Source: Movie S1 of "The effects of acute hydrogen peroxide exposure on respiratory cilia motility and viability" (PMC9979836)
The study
The author incubates pieces of freshly isolated mouse (C57/BL6) trachea for 10 min in medium with different hydrogen peroxide concentrations, or in medium without it (sham), washes them, and films the ciliated epithelium 0 to 120 min later to assess cilia motility and the fluid flow that cilia generate.

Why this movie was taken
It shows the sham (control) tissue, with no hydrogen peroxide. Four panels, labelled as controls: A, 0 min; B, 30 min; C, 60 min; D, 120 min after sham treatment. These are separate recordings, and the printed times are times after treatment, not a running clock. Live DIC microscopy, 63x oil objective, 37 °C, no fluorescent marker. Microspheres of 0.50 µm were added to the bathing medium so that flow could be tracked. Movies for motility and flow were recorded at about 30 frames per second and those for beat frequency at about 300; which was used here, and the playback speed, are not stated. Scale bars 10 µm.

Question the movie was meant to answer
How do the cilia and the microspheres in the medium behave in sham-treated tissue at each of the four timepoints?

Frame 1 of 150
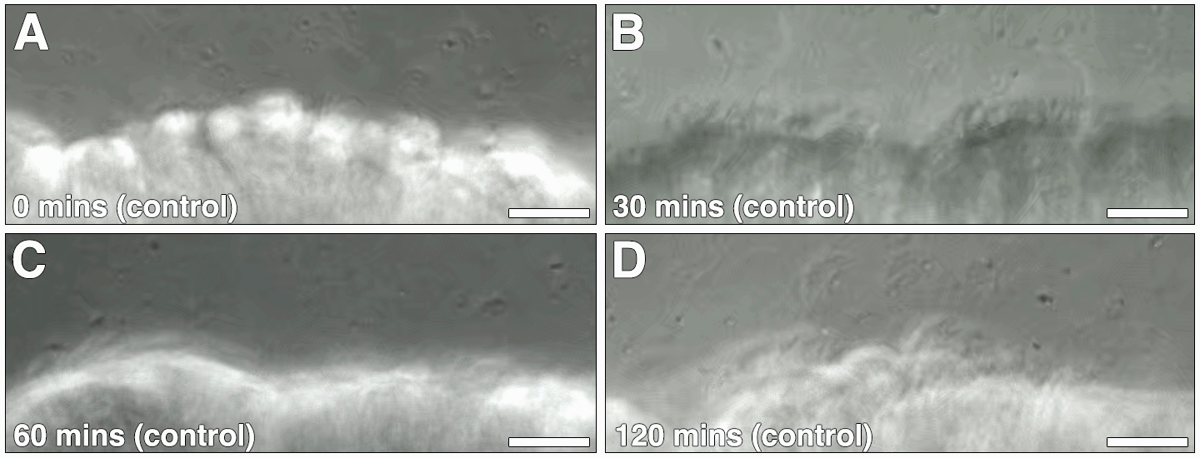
Mouse tracheal epithelium is seen here edge-on, with its apical surface facing the bathing medium. Multiciliated cells normally carry hundreds of motile cilia, each a few micrometres long, among secretory cells whose apices often dome into the lumen; basal cells lie beneath. In each cilium, dynein arms burn ATP to slide the microtubule doublets of the 9+2 axoneme, and the axoneme converts sliding into bending. A fast effective stroke and a bent recovery stroke, coordinated between neighbours, push fluid along the surface and in the animal clear mucus toward the larynx. The 0.50 µm microspheres report that flow. Because these pieces had no peroxide, they test whether isolation, washing and up to two hours in culture alone impair the cilia, the baseline for judging oxidant damage.

All four pieces keep a continuous epithelial border. Fine ciliary fringes project from it, clearest as tufts at 30 min and as a deep fringe at 120 min, so cilia are still present at the latest time. At 0 min rounded apices bulge from the border, probably secretory cells or swollen ciliated ones, with thin cilia between them. Small particles in the medium are probably microspheres. One still cannot show beating or flow, and differences between these separate recordings may reflect the region or focal plane.

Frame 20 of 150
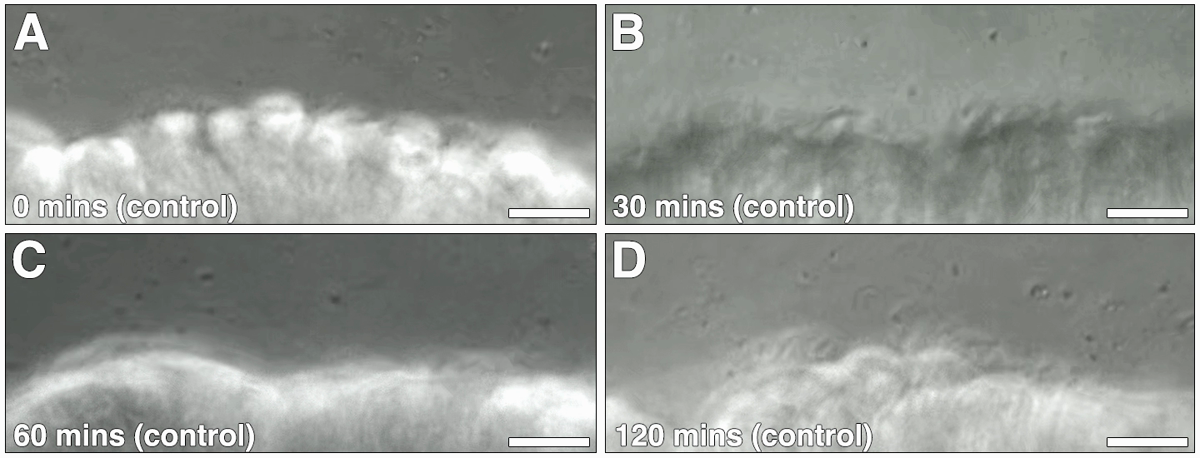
The cilia are beating and driving a directed current in every piece, including the one kept for 120 min after sham treatment. There the fringe changes from upright splayed tufts to flattened, leaning ones and back while the cell bodies beneath hold still, so the axonemes are bending rather than the tissue drifting. A loose cluster of particles above it travels about 17 µm in 13 frames, always the same way. At 30 min the tufts also reshape repeatedly, and one particle covers about 25 µm in 13 frames; at 60 min particles drift the same way over a shifting fringe.

At 0 min cilia between the bulging apices change shape too, and single particles advance about 0.3-0.5 µm per frame in one direction. Such persistent one-way travel rules out Brownian motion. In this study's recording of tissue given 1% peroxide, microspheres only jitter in place, so the chamber itself probably adds little flow.

Dynein and its ATP supply therefore still work after two hours in medium. Brief standstills around frames 5-7 in three pieces are repeated images, not ciliary pauses. Playback speed is unknown, so these steps give neither flow speed nor beat frequency.

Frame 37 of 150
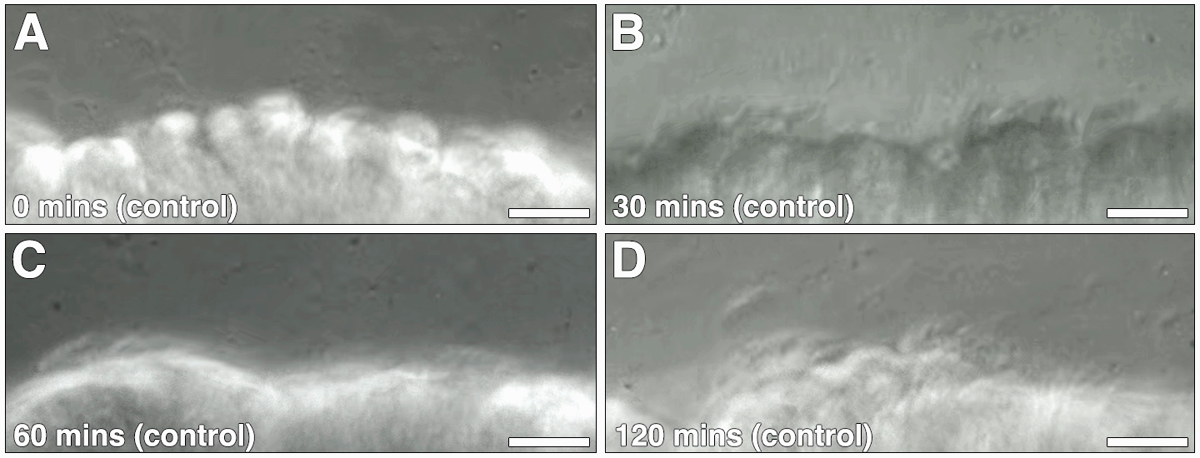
The cilia keep a directed current going in the 120 min piece, which now carries in fresh material. As the earlier particle cluster leaves downstream, a faint crescent-shaped body about 7-8 µm long, perhaps mucus or cell debris, arrives from upstream. It advances about 9 µm in 8 frames and lifts about 2 µm away from the surface as it nears the ciliated bulge, probably following streamlines deflected over it. Small particles just ahead of it travel the same way at a similar or slightly higher rate. Because larger material and small particles move together, this looks like bulk flow rather than the motion of one particle.

At 30 min the tufts go on leaning and straightening. In the dip between two ciliated stretches, a grainy patch appears, fades and returns while the neighbouring cell bodies stay put, possibly cilia sweeping through the focal plane. The 60 min fringe keeps reshaping. At 0 min the bulging apices hold their shape while several particles drift past them at about 0.7-0.8 µm per frame. I see no loss of motility at any timepoint.

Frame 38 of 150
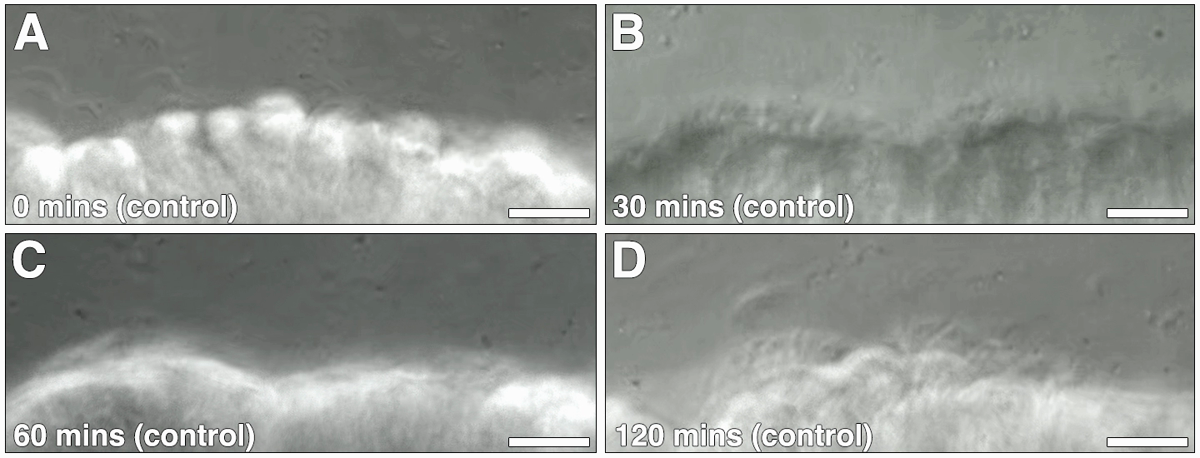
The cilia beat quickly compared with the fluid they move. In a single frame step the fringe changes shape in several pieces, while tracked particles at 60 min advance only about 0.7-0.9 µm, again in the same direction. At 30 min, splayed tufts become a lower, finer fringe, and the grainy patch in the dip disappears. The fringes at 60 and 120 min also change outline over stationary cell bodies.

This contrast fits flow at low Reynolds number. The recovery stroke pulls some fluid back, so net transport comes from its asymmetry with the effective stroke. Particles well above the tips may also move more slowly than fluid beside them.

At 0 min the bulging apices keep their positions, but faint arcs between them and bright patches over them change within this step, probably as cilia sweep across or behind the cells. That strengthens the case for beating there. One step cannot give a beat frequency, since adjacent frames may catch very different stroke phases.

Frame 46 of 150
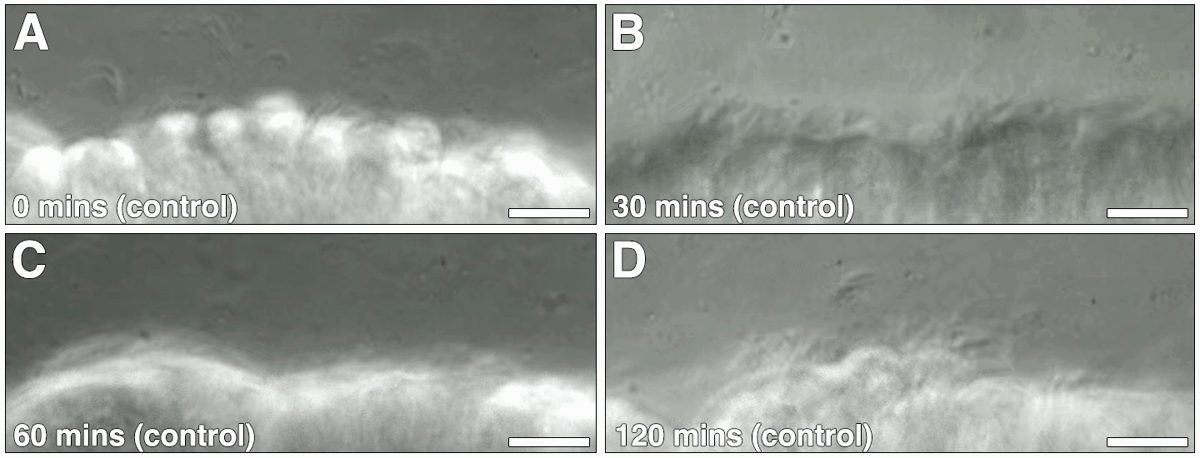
The cilia sustain transport at 120 min, carrying the faint body seen earlier over the ciliated bulge along with microsphere-sized particles. The body and a nearby particle pair each advance about 10-12 µm in 8 frames, keeping close company, which supports bulk flow. Having lifted on its approach, the body rises only another 1-2 µm as it passes over the crest, as expected if streamlines follow the tissue contour.

It changes from a smooth crescent to a compact patch with parallel streaks. Shear above the cilia may be rotating or folding it, although passing into focus could do the same. A mucus strand or a shed ciliary tuft are both possible.

At 30 min, a particle cluster well above the tips also moves the same way while tufts keep reshaping and the patch in the dip comes and goes. At 0 min, particles and faint curved bodies move in one direction, the quickest about 10 µm in 10 frames as it climbs toward the tallest apex, so the fluid there is flowing too. The 60 min fringe also keeps changing shape over its bright, steady cell bodies.

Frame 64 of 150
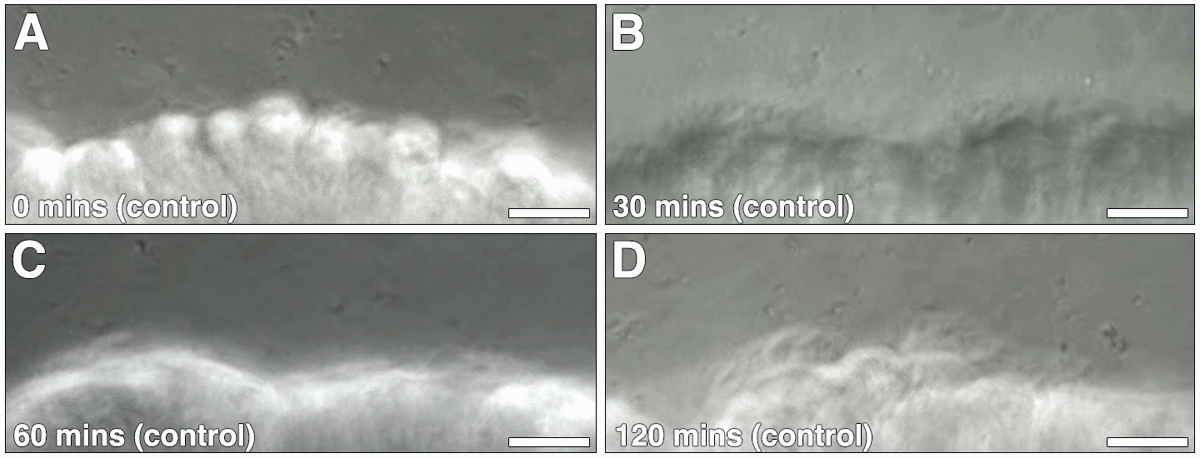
The cilia move fluid at 0 min faster close to the cells than farther out. One particle clump there advances about 10 µm in 9 frames as it rises over the tallest apex, nearly twice as far as a clump several micrometres higher, while thin cilia rearrange between bulging apices that stay put.

At 120 min the suspended body crosses the crest and sinks toward the downstream flank, covering about 32 µm in 18 frames and dropping about 6 µm. Its descent completes the contour-following path. It also speeds up from roughly 1.6 to 2 µm per frame as it nears the ciliary layer. Passive chamber flow would usually slow near a surface, so both pieces favour cilia as the driver, though local tissue shape could contribute. The body now looks like a compact granular clump, perhaps mucus or debris with trapped microspheres, making a single ciliary tuft less likely.

At 60 min particles keep drifting the same way, and the 30 min tufts keep reshaping.

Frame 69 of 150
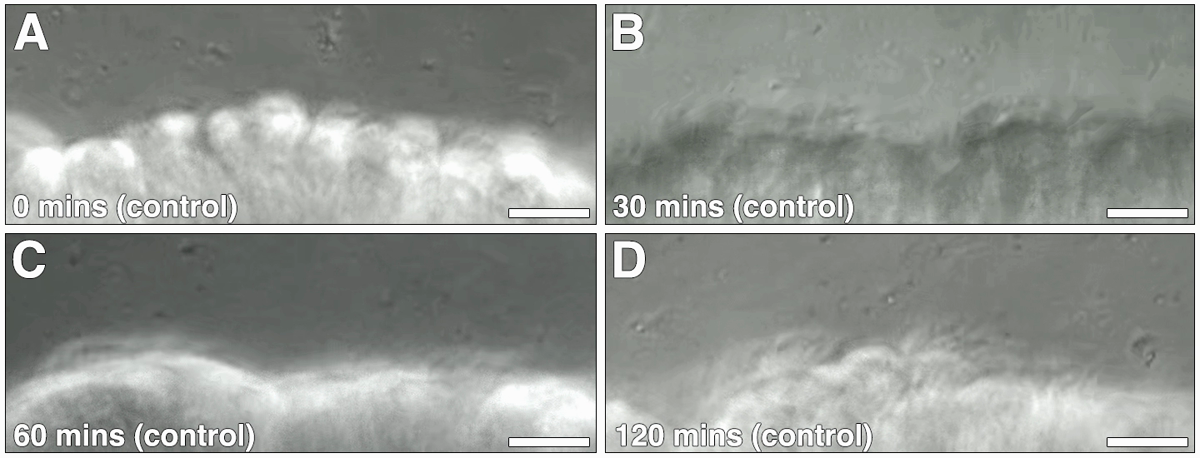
The cilia at 0 min continue to carry material steadily. A particle clump well above the bulging apices travels about 5 µm in 5 frames, advancing at nearly every step while the apices stay put. Fine streaks between the apices appear, tilt and vanish, and the mottling over one bulge shifts back and forth, most likely cilia sweeping across the cell.

At 120 min the suspended body slows to roughly 0.7-0.8 µm per frame as it sinks beyond the crest. Height alone therefore does not set its speed; local contour or a sparser ciliary drive on this flank, where the border looks flatter and its fringe shorter, could explain the change. It also changes from a granular clump to a ring-like outline, probably tumbling in shear or shifting in focus.

Fringes at 30, 60 and 120 min keep reshaping, with no sign of motility loss.

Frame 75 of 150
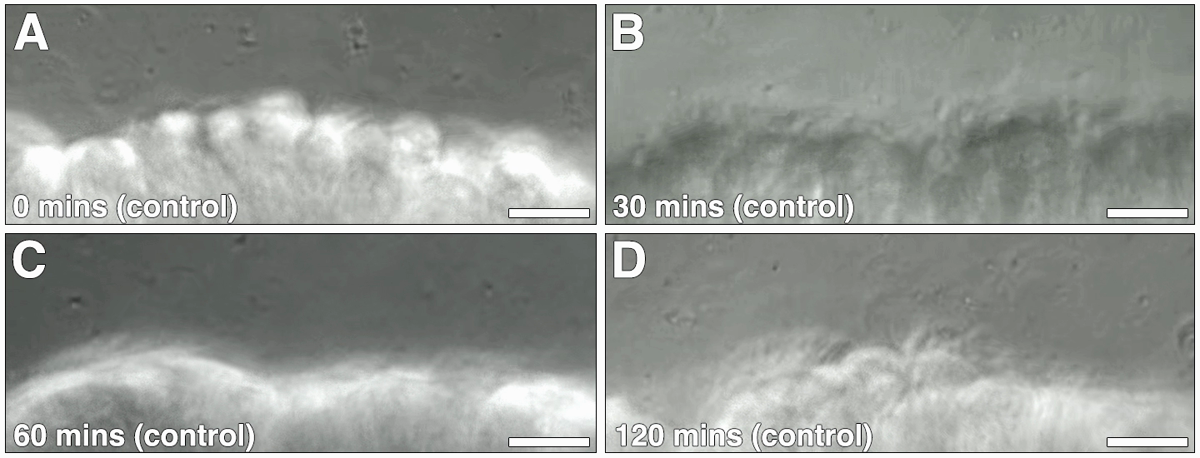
The cilia at 120 min keep the current steady, so the suspended body's slowing probably reflects where it is rather than a weakening beat. While the body travels about 5-6 µm beyond the crest and begins to leave the field, a group of microsphere-sized particles above the crest covers about 9 µm in the same 6 frames, roughly the rate the body had there. Flow is therefore faster over the ciliated bulge than on its flank, as expected if fluid is squeezed over the convex tissue or ciliary drive is stronger there. Background flow deflected by the bulge could do the same. The body also stops sinking and runs roughly level.

At 0 min two particle clumps well above the apices advance together by 3-4 µm, and at 60 min a particle moves 7-8 µm, all in the same direction. At 30 min the patch in the dip fades and returns in the same place, supporting recurrent ciliary sweeping rather than passing debris. Particle height differs, so these distances do not rank the timepoints.

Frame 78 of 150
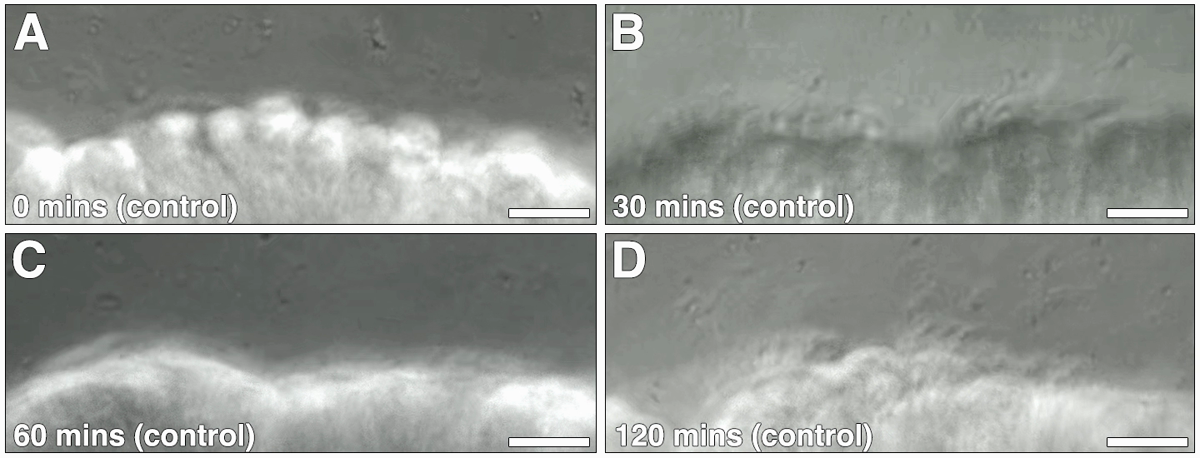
The cilia at 120 min carry a more extended load past the crest: a faint textured veil about 10 µm tall, probably mucus, with particles beside it. It advances roughly 4-5 µm in three frames with top and bottom staying nearly in step, so the fluid there shears little over that height, or the veil is cohesive enough to resist it. The earlier suspended body has left downstream.

The last step is the largest for the veil and nearby particles, and seemingly for particles at 0 min too. Because those are separate recordings, uneven frame sampling explains this better than ciliary pulses.

At 30 min the grainy patch in the dip is present, gone and present again over three frames, then gone. One such recurrence would suit a cyclic beat, but the tufts on either side do not repeat in step with it, so it gives no beat frequency. Nothing suggests motility loss.

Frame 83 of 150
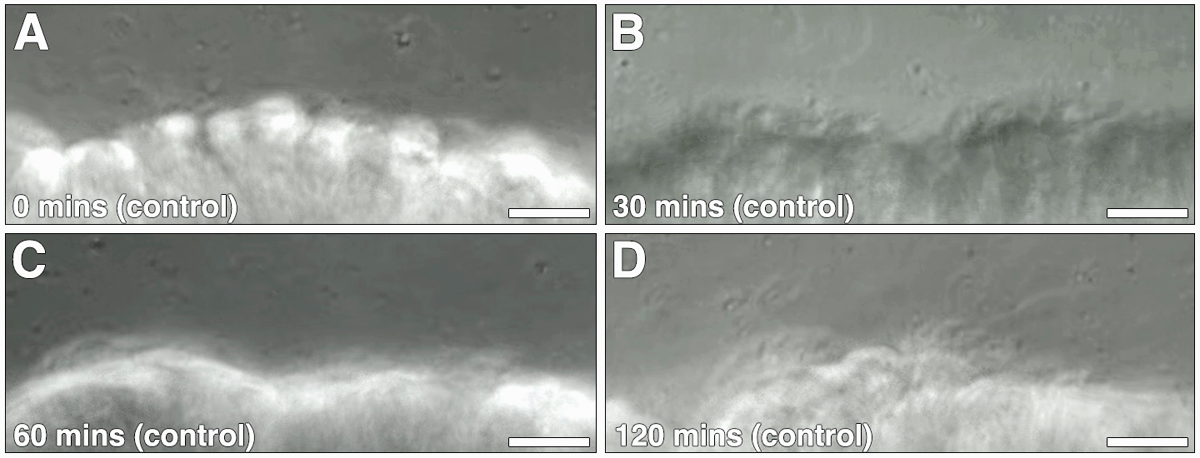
The cilia at 60 min now give their clearest evidence of beating. Over the downstream stretch of epithelium, a soft band of cilia resolves into slanted streaks for one frame, smooths into a low arch in the next, and goes on nearly alternating between the two forms while the cell bodies below stay put. Such repetition fits cyclic strokes, the cilia passing through recurring phases or sweeping in and out of the focal plane. A period close to two displayed frames could be aliased, since mouse tracheal cilia typically beat near 20 Hz [PMC12566158], so it gives no beat frequency. Above them a dark particle advances at every step, about 4-5 µm in 5 frames, rising by perhaps 1 µm. Its steps are uneven, so single-step speeds are unreliable.

At 30 min the tufts keep reshaping between ragged and flatter forms, without a clear repeating order. At 120 min the tufts over the crest stand tall, flatten and splay again, so individual axonemes still bend widely. At 0 min a particle clump drifts about 3 µm over stationary apices. All four pieces therefore retain beating and one-way transport.

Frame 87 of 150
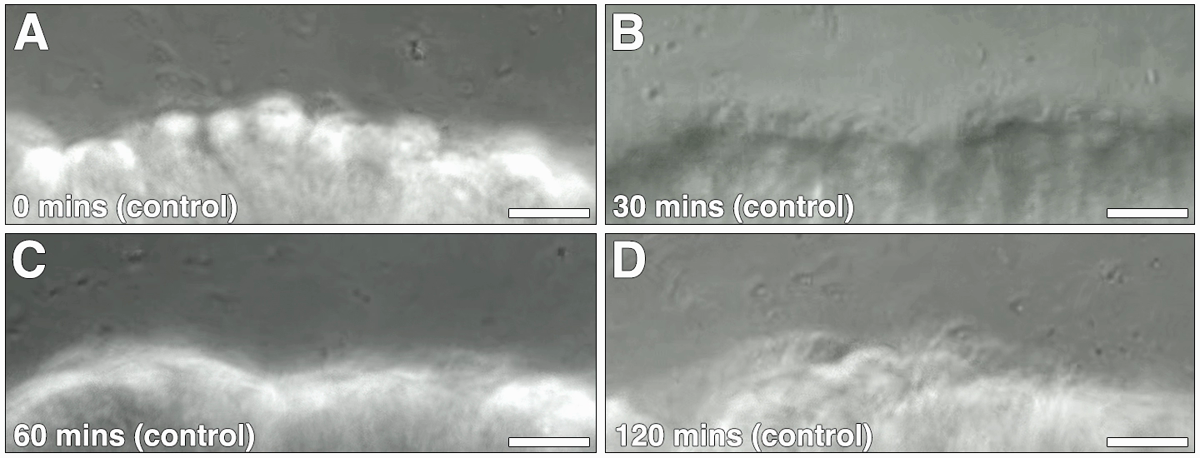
The cilia at 120 min give the clearest view yet of bending. Beside a smooth dome on the crest, one tuft opens into a fan about 5 µm tall, with separate streaks curving downstream, then leans lower and flattens over the next two frames. The splayed streaks suggest that neighbouring cilia or bundles hold different bend angles at once, as expected if their phases are offset, although cilia arising from different depths could look the same. This downstream lean could belong to the effective stroke, but sampling is too coarse to assign phases.

The dome holds its shape and shows no clear fringe of its own; it is probably a non-ciliated secretory cell between ciliated ones. Upstream, fresh particles advance and rise slightly as they approach the crest, repeating the earlier contour-following path.

At 30 min the dip's patch reappears for one frame before the fringe flattens. At 0 min a clump moves about 1.5 µm downstream while sinking about 1 µm, so its path is not simply parallel to the surface. I see no loss of motility.

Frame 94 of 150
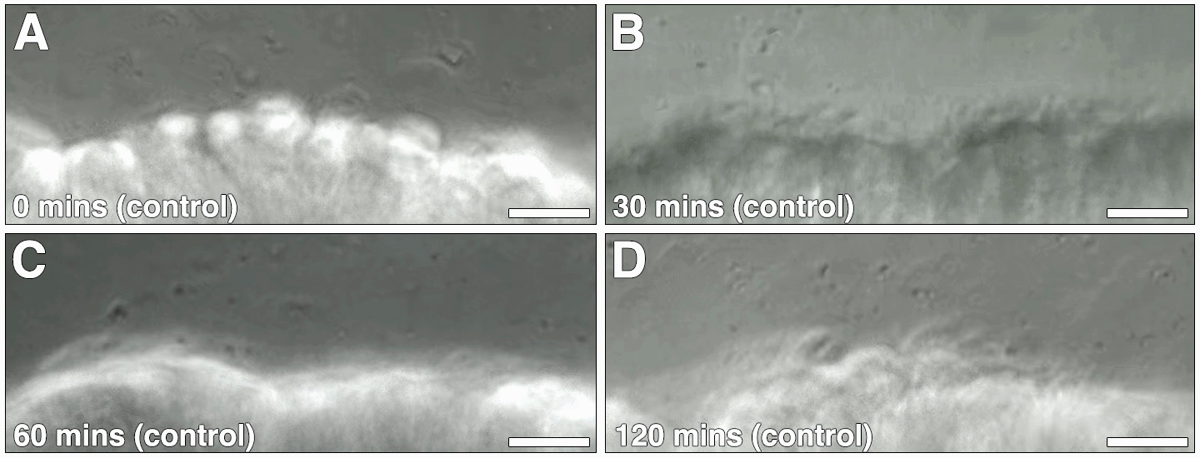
The fluid at 120 min speeds up as it climbs the ciliated bulge, now visible within one group of particles. Between the previous and current frames the rear particle travels about 8 µm, the middle one 9-10 µm and the front one, nearest the crest, 10-11 µm, so the gaps between them widen. The rear particle rises about 2.5 µm while the front one stays level. Rear and front begin at similar heights, so position along the bulge, rather than height alone, probably sets their speeds. That strengthens the earlier reading of faster flow over the crest, but background flow squeezed over the bulge would do the same.

On the dome's upstream side, curved parallel streaks appear in the final step where the fringe had been smooth, so cilia still sweep beside this probably non-ciliated cell.

At 60 min, a dark clump climbs the bulge's upstream flank as it advances. At 0 min, a clump drifts 4-5 µm and elongates, probably turning in shear. The 30 min fringe keeps reshaping.

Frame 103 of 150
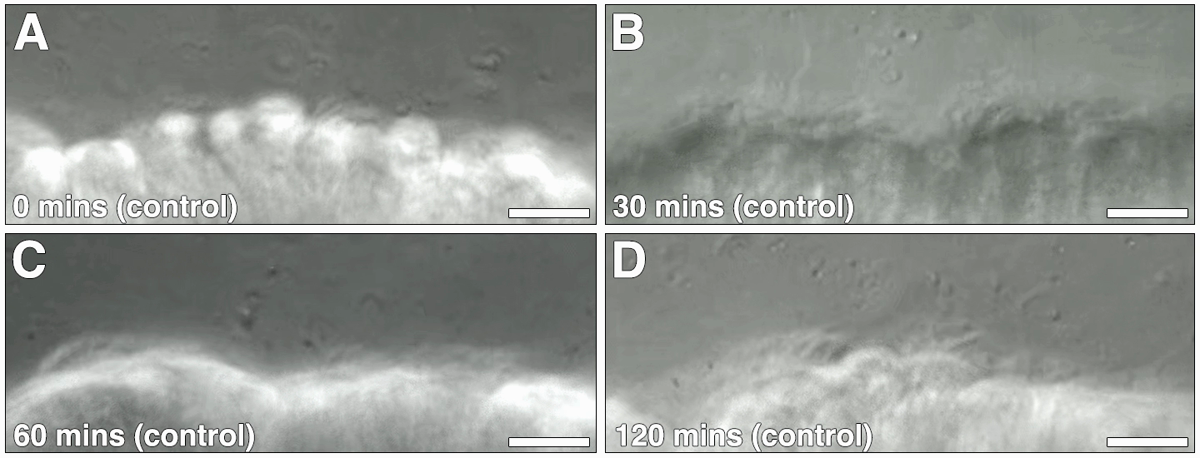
The cilia at 0 min lean together over the neighbouring apices, so the bulging cells do not block the stroke. Behind one tall apex, long parallel streaks emerge from the cleft and arch downstream across the next cell in the last few frames, while the apices stay put. The changing bright patches inside the large downstream bulge are probably cilia sweeping across it.

Particles skimming these apices outrun those farther out. One clump passing over the tall apex covers about 7 µm in 5 frames and a small one just above the next cells about 5 µm in 6, against roughly 3 µm in 6 for a V-shaped clump higher up. Flow along a passive wall should be slower near the surface, so this favours ciliary drive, although the V-shaped clump also lies farther downstream.

At 60 min, what is probably the earlier climbing clump crosses the crest and covers about 16 µm in 9 uneven steps, while a particle above and ahead of it covers only about 12 µm. The slanting group therefore turns more upright, as shear with faster fluid near the cilia would do. At 30 min particles travel nearly 20 µm as tufts reshape; at 120 min the fringe still splays and flattens around the steady dome.

